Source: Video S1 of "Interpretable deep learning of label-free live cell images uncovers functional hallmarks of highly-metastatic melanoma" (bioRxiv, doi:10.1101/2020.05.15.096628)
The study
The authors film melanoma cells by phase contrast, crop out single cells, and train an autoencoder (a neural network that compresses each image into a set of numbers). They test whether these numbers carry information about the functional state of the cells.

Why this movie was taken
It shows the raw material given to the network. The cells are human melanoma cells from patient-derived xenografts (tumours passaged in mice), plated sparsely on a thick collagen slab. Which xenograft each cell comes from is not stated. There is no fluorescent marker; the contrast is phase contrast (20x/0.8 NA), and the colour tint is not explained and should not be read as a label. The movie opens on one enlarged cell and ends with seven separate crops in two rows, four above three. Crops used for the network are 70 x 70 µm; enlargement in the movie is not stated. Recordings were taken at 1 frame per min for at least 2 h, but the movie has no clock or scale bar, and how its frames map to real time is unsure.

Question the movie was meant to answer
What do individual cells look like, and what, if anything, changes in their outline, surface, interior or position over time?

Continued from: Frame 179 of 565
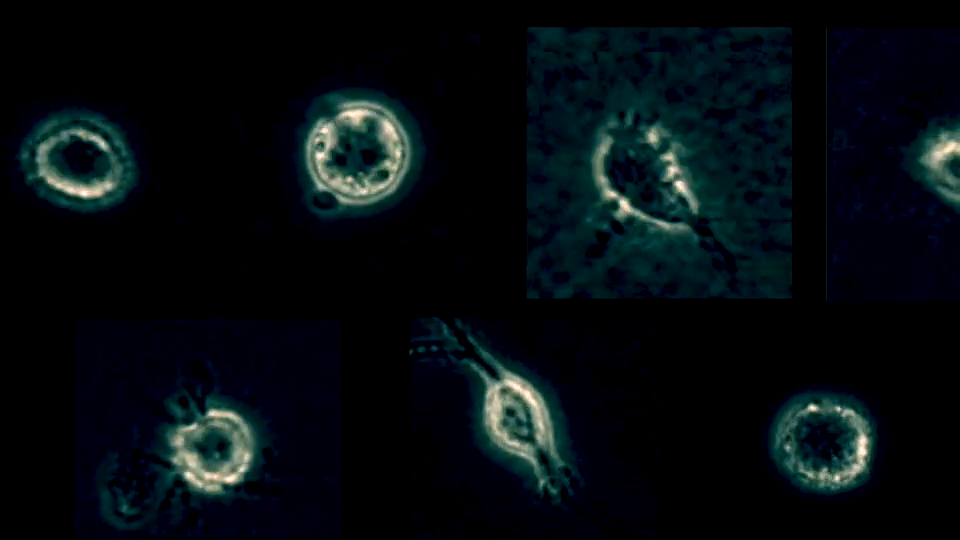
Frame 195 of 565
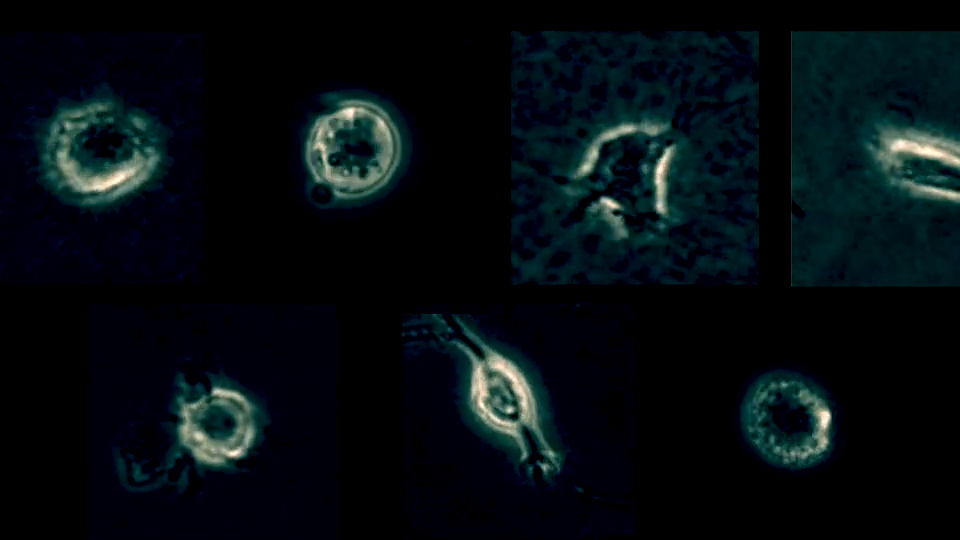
The small refractile melanoma cell spreads, probably as adhesions form around its edge, changing from a compact oval to a broader, granular body with part of its rim broken, even as the view zooms out. The gradual course supports restarting footage as the explanation for the earlier abrupt switch to a round cell.

The oblique cell abandons its tapered, anchored shape for a cornered one, probably by releasing one attachment and then tensing between others. Its tail persists briefly, gives way to a blunt, beaded end, and the body rounds for a few frames before concave bright flanks form between dim, broken corners. Every stage matches frames 96 to 113, so this is replay and not a second release.

The spindle's lower process narrows and splays into a fork, supporting real extension from the blunt end, probably actin-driven probing of collagen. The granular cell stays round but keeps a bright patch on one side of its rim, perhaps a local ruffle. The ringed cell enlarges the dark projections on one flank while a thin strand on the opposite flank fades, so it seems to shift its reach from one side to another. The round cell's organelle pattern repeats, as expected from replay.

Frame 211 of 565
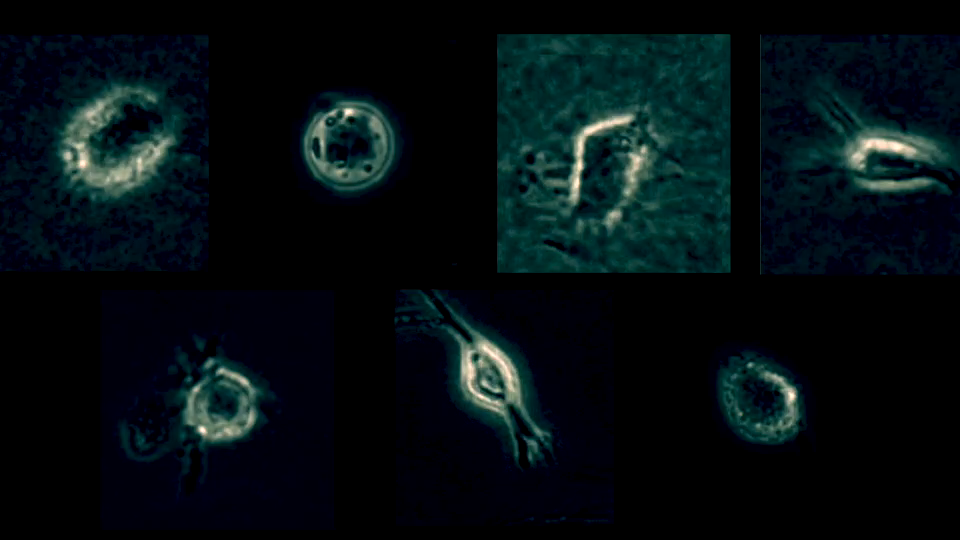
The cornered melanoma cell cycles through loosening and contraction. One concave flank loses its bright halo as that edge probably thins onto collagen, then both sides draw into a rounded tip, which opens again as the opposite flank straightens to a sharp corner. This order matches frames 113–137 closely, so it is probably replay and adds no evidence of repeated cycling.

The ringed cell instead extends a dark process on its lower side over several frames, and the spindle's fork lengthens and splays, consistent with actin-driven probing of the matrix. The granular cell gradually turns from round to oblique oval as its bright patch spreads into a crescent along the rim, which weakens the idea of a fixed local ruffle. The once-refractile cell becomes an oblique, granular ring open at one end, suggesting continued uneven flattening.

The cell at the far end of the row snaps from a long body to a small lens within two or three frames. An intermediate shape is visible and no other clip restarts then, so this is probably real contraction after one end lost its grip. Straight strands then fan out from one end as the body lengthens again; they may be retraction fibres, thin protrusions or aligned collagen. The round cell's lobe vanishes on its usual schedule, again replay.

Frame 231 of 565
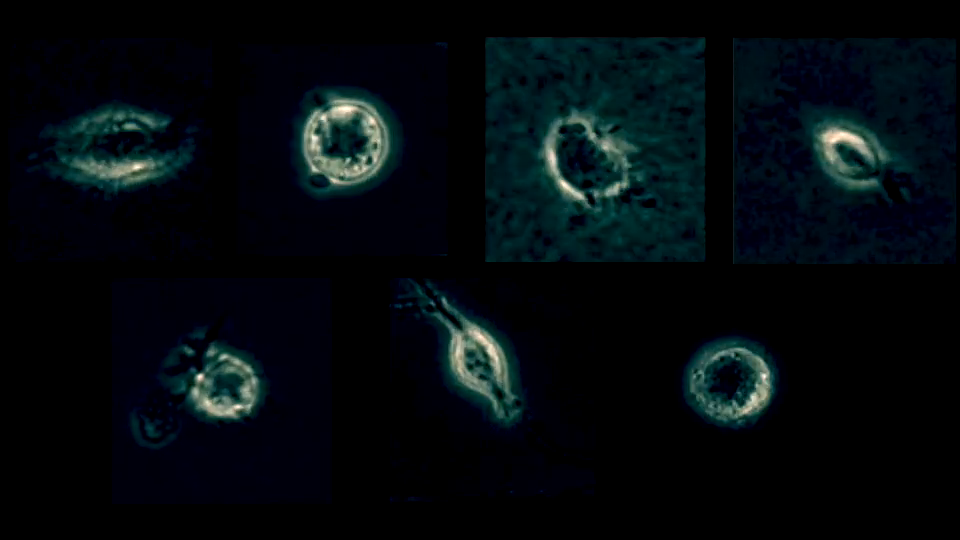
The once-refractile melanoma cell trades a flattened ring for a spindle, probably by anchoring two ends to the collagen and pulling its flanks taut between them. It stays a broad ring with an off-centre dark interior for most of the interval, then elongates in one step and lengthens further over the next few, with dark strands beyond its tips. The later lengthening supports real polarisation, but the first step coincides with a background shift and repeats the jump near frame 136, so its speed is uncertain.

The cornered cell loses its oblique, stretched form and becomes compact, with beads and short projections along one side, much as around frame 137, so this is probably replay. The granular cell's brief lobe and return to a smooth disc repeat frames 161–179. The far cell's sudden rounding and the spindle's abruptly blunt fork also suggest restarts.

The round cell's lobe returns 63 frames after its last return, the same spacing as on earlier cycles, and within about three frames of the other restarts. The brief granular look of its interior comes with a background flash already seen at frames 42 and 106. A fixed loop therefore explains the lobe's return without a new bleb.

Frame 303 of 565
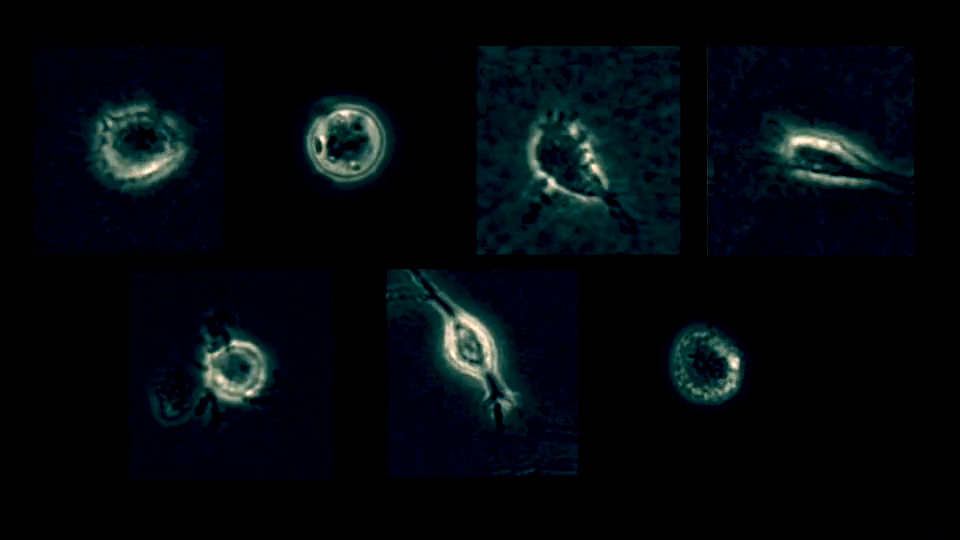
The far melanoma cell in the upper row builds a polarised shape, loses it quickly and starts again, probably because end adhesions hold its flanks taut until one gives way. It lengthens from a compact lens into a wedge with a long, dark process, then shortens to a small lens over two or three frames near 265, with an intermediate visible, before strands fan out and it lengthens once more. The fast collapse and slower regrowth repeat those near frame 203.

At frame 275 all seven crops jump together, so the changes at that step are an edit. The far cell's second lens, the spindle's return to a blunt fork and the shrinking of the upper-row cell to a compact body there are not cell behaviour.

Before this, the upper-row cell that had become a spindle opens into a broad, broken form and is replaced by the small refractile cell, whose pale margin widens steadily. After the edit it widens again and ends broad and granular, so the spreading is steady and the apparent brief rounding is not real. The oblique cell's return to a teardrop with a dark tail resembles frames 137–179.

The round cell's lobe disappears twice, after the same vesicle clustering beside the cortex; its early reappearance between them also falls at the edit.

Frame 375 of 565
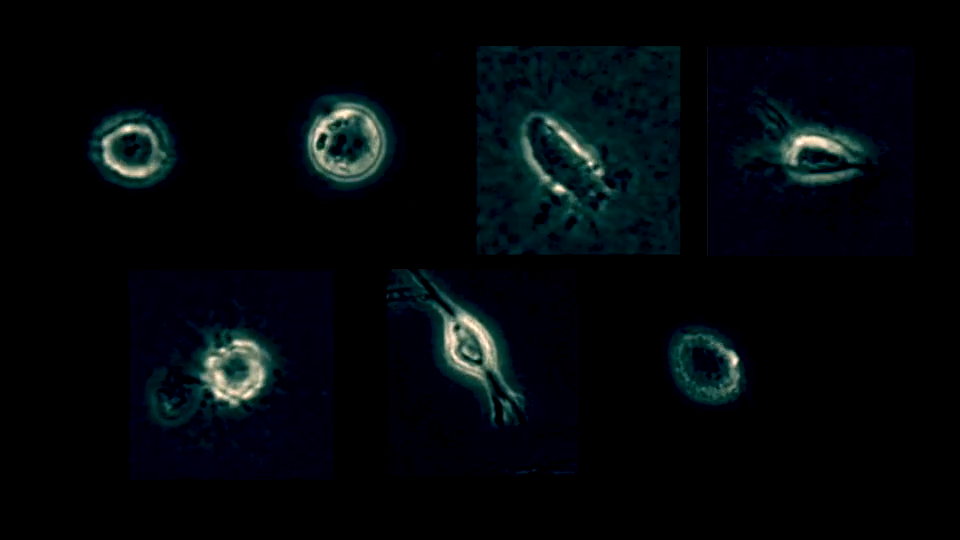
The first cell in the upper row spreads, polarises briefly and loses that polarity, probably because adhesion at its two ends does not hold against contraction. Its granular ring opens on one side, then one flank turns concave beside fine strands, suggesting local tension and grip before it elongates. It becomes a lens with two tapered ends, then a broad, ragged body with streaked flanks. The small refractile cell that follows is another probable restart, and its widening pale margin repeats the earlier flattening. I would qualify the earlier reading of real polarisation: it is visible, but transient.

The spindle keeps both processes while its fork splays, so its end adhesions are probably more durable. The teardrop-shaped cell becomes cornered, then ragged and bent, ending with two oblique flanks and an open end, again without settling on one axis. The granular cell shows its brief lobe, then a smooth disc and an oblique oval, as before. The round cell's lobe returns and vanishes, as expected from replay.

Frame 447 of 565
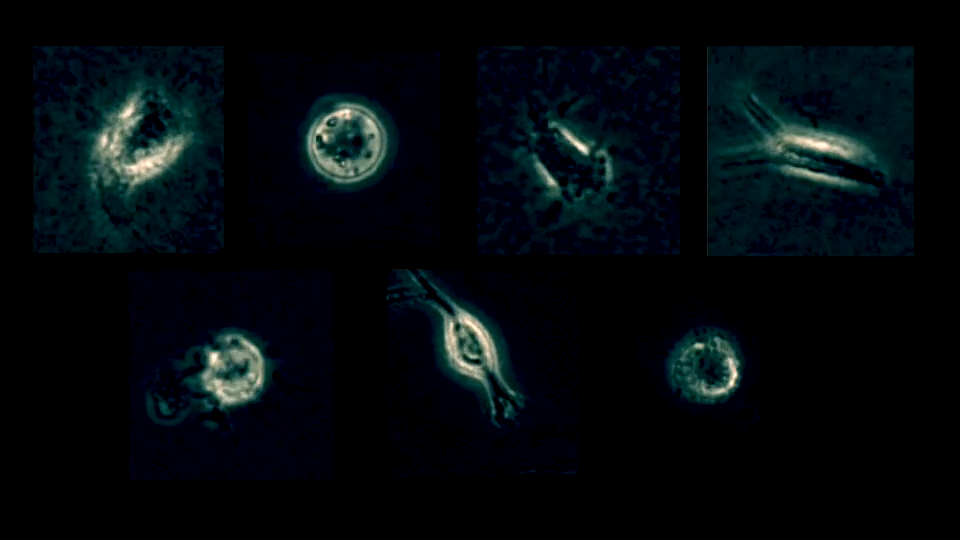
These melanoma cells differ mainly in how long they hold a polarised shape, probably because each balances cortical contraction against grip on collagen differently. The first upper-row cell again flattens from a compact ring into a broad, granular body, remains wide through several views, then becomes a tapered lens and ends ragged and open. This order matches its previous course, so it is probably replay: it confirms which way the change ran, but not that the cell polarises repeatedly.

The far cell's lengthening, shortening and renewed lengthening also look replayed. The third cell shifts from teardrop to cornered, bent and broken forms without settling on an axis, while the spindle keeps both processes.

The ringed cell's dark projections give way to lobes on one side, perhaps retracted stubs or blebs. A faint, ring-edged body beside it persists; it may be an out-of-focus cell, debris or a thin extension. The round cell's lobe comes and goes and the granular cell's rim crescent returns, adding no clear new behaviour.

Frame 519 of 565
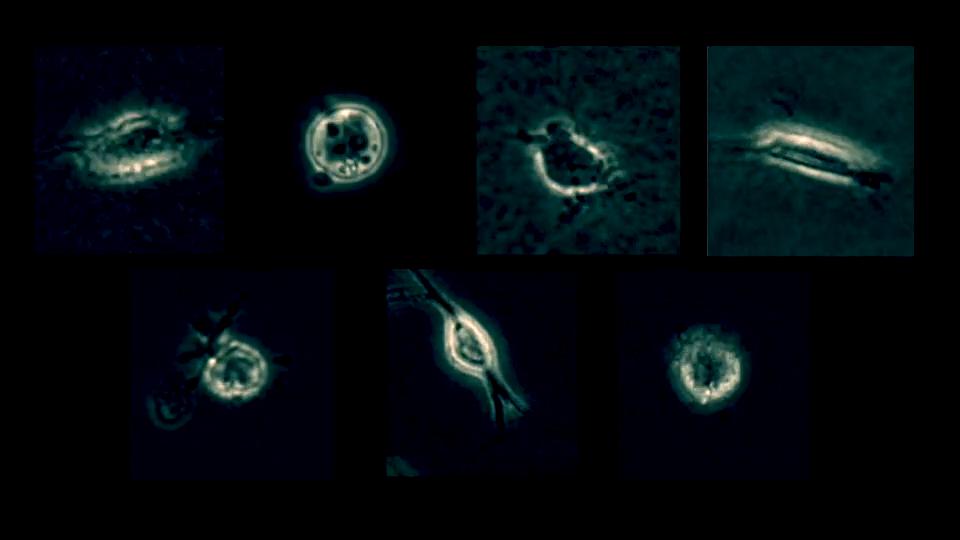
The first upper-row melanoma cell spreads evenly before it polarises, probably because it must build grip on collagen around its edge before contraction between two ends can stretch it. After an abrupt restart as a small refractile body, it becomes oval, dims as its pale margin widens, and flattens into a broad granular ring. The ring then opens on one side and elongates into a lens with dark strands at both ends. This replays the known course, but shows its order clearly.

The spindle again restarts with a blunt lower end that lengthens into two prongs, consistent with actin-driven probing while its opposite process holds. The ringed cell's short projections end as long, dark branches, which may be protrusions or displaced fibres. The third cell passes through teardrop, cornered and bent forms to a broad, broken-edged body, still without a stable axis.

The granular cell's rim patch is followed by a lobe, then a rounder body with a fuzzy margin, possibly a ruffle being reabsorbed. The round cell's lobe goes and returns, as in earlier replays.

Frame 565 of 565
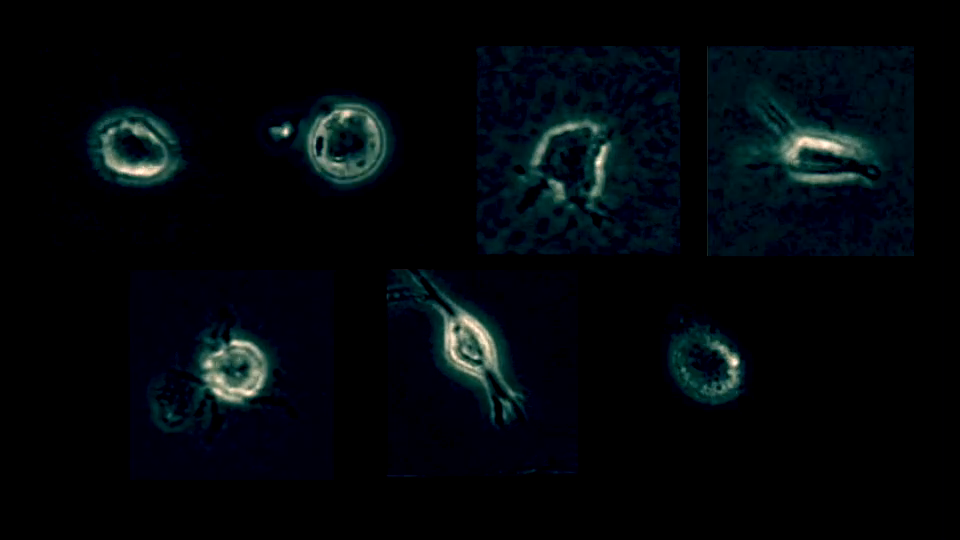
These melanoma cells end much as they began: one stays round, one holds a bipolar form, and others repeatedly remodel, probably reflecting different balances between cortical contraction and grip on collagen. The first upper-row cell stretches into a longer lens, then turns broad and ragged as its axis fails. An abrupt restart returns it to a small refractile body, whose pale margin widens again as it flattens. The third cell narrows, draws into a tailed teardrop and becomes cornered, a familiar course and probably replayed.

The far cell restarts compact, lengthens, then snaps short within a few frames near 556 and extends strands and a longer body again. This collapse falls in the middle of its clip, as on earlier passes, so it is the cell's own change seen again and not a restart.

The ringed cell's branches shorten to dark lobes; its spiky ring then appears in one step, as the clip restarts, and dark projections return. The spindle's blunt process splays again while its opposite end holds, and the granular cell turns from round to an oblique oval with one bright rim patch.

The round cell loses its lobe again and its dark oval body returns. A bright particle beside it in the last view also flashed up at the same stage of the clip in frames 23, 210 and 274, each time for one frame only. It is one passing piece of debris replayed, unlikely to be a shed lobe, because it lies away from the lobe's site.

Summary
Each melanoma cell's shape probably reflects a balance between actomyosin tension, actin-driven protrusion and grip on collagen. Real times are unknown. Each clip loops, about every 63 frames for the round, spindle, far and granular cells, 83 for the third upper-row cell and 91 for the first upper-row and ringed cells, and all jump together at frame 275. Frames 1–565 therefore hold about one independent pass per cell.

The round cell stays taut and unspread while its organelles regroup (frames 1–63). Its marginal lobe is lost once per pass, in a single step mid-clip (frame 8), and reappears only at or within a few frames of a restart or edit. The first upper-row cell flattens gradually from a refractile body into a broad ring (160–226), becomes a spindle in one step (227), then turns broad and ragged (by 250). The third passes through teardrop, cornered and bent forms without keeping an axis (75–145). The far cell lengthens with a long process (229–264), snaps short within two or three frames (265) and extends again; the same collapse is seen at 203.

Below, the ringed cell grows dark projections (177–211), which later shorten to lobes (229–247). The spindle stays bipolar while one process lengthens and splays (167–229). The granular cell shifts between round and oval, with a changing rim patch and a brief curved lobe (160, 222). Later frames repeat these courses.

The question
The movie answers this partly. It clearly shows different forms: round (frame 1), notched (151), bipolar (231) and cornered (565). Outlines change most in the first, third and far upper-row cells and least in the round cell and spindle body. Surfaces change through projections, lobes, forks and rim patches (125–231), although projections may be confused with collagen fibres, and blebbing is unproven. The interior clearly rearranges in the round cell (1–63), but organelles cannot be identified. Position is not answered, because crops without landmarks could hide migration. Rates are also unresolved without a clock, and every apparent rhythm comes from replay. The movie does not show whether these features predict functional state.

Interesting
1. The round cell rearranges its organelles while its outline barely changes (frames 1–63). Transport or cytoplasmic flow may carry on without spreading. I am fairly sure of the rearrangement but unsure of the cause; focus drift could contribute. Test: image labelled lysosomes, lipid droplets and melanosomes in 3D, with microtubule or myosin inhibitors.

2. The spindle keeps one process while the other lengthens and splays (167–229). One end may be firmly attached while the other probes the collagen. I am fairly sure of the asymmetry and direction, but it is one event seen several times. Test: image actin, paxillin and collagen together, then cut each process with a laser and measure recoil.

3. Polarity is built and lost: the first upper-row cell flattens before it elongates and then loses its axis (160–250), and the far cell collapses quickly but regrows more slowly (203–228). End adhesions may fail under contraction. I am fairly sure of the order, less of the speed of the first cell's one-step elongation, and unsure of the cause. Test: follow many uncut recordings with traction microscopy while changing myosin activity or integrin binding.

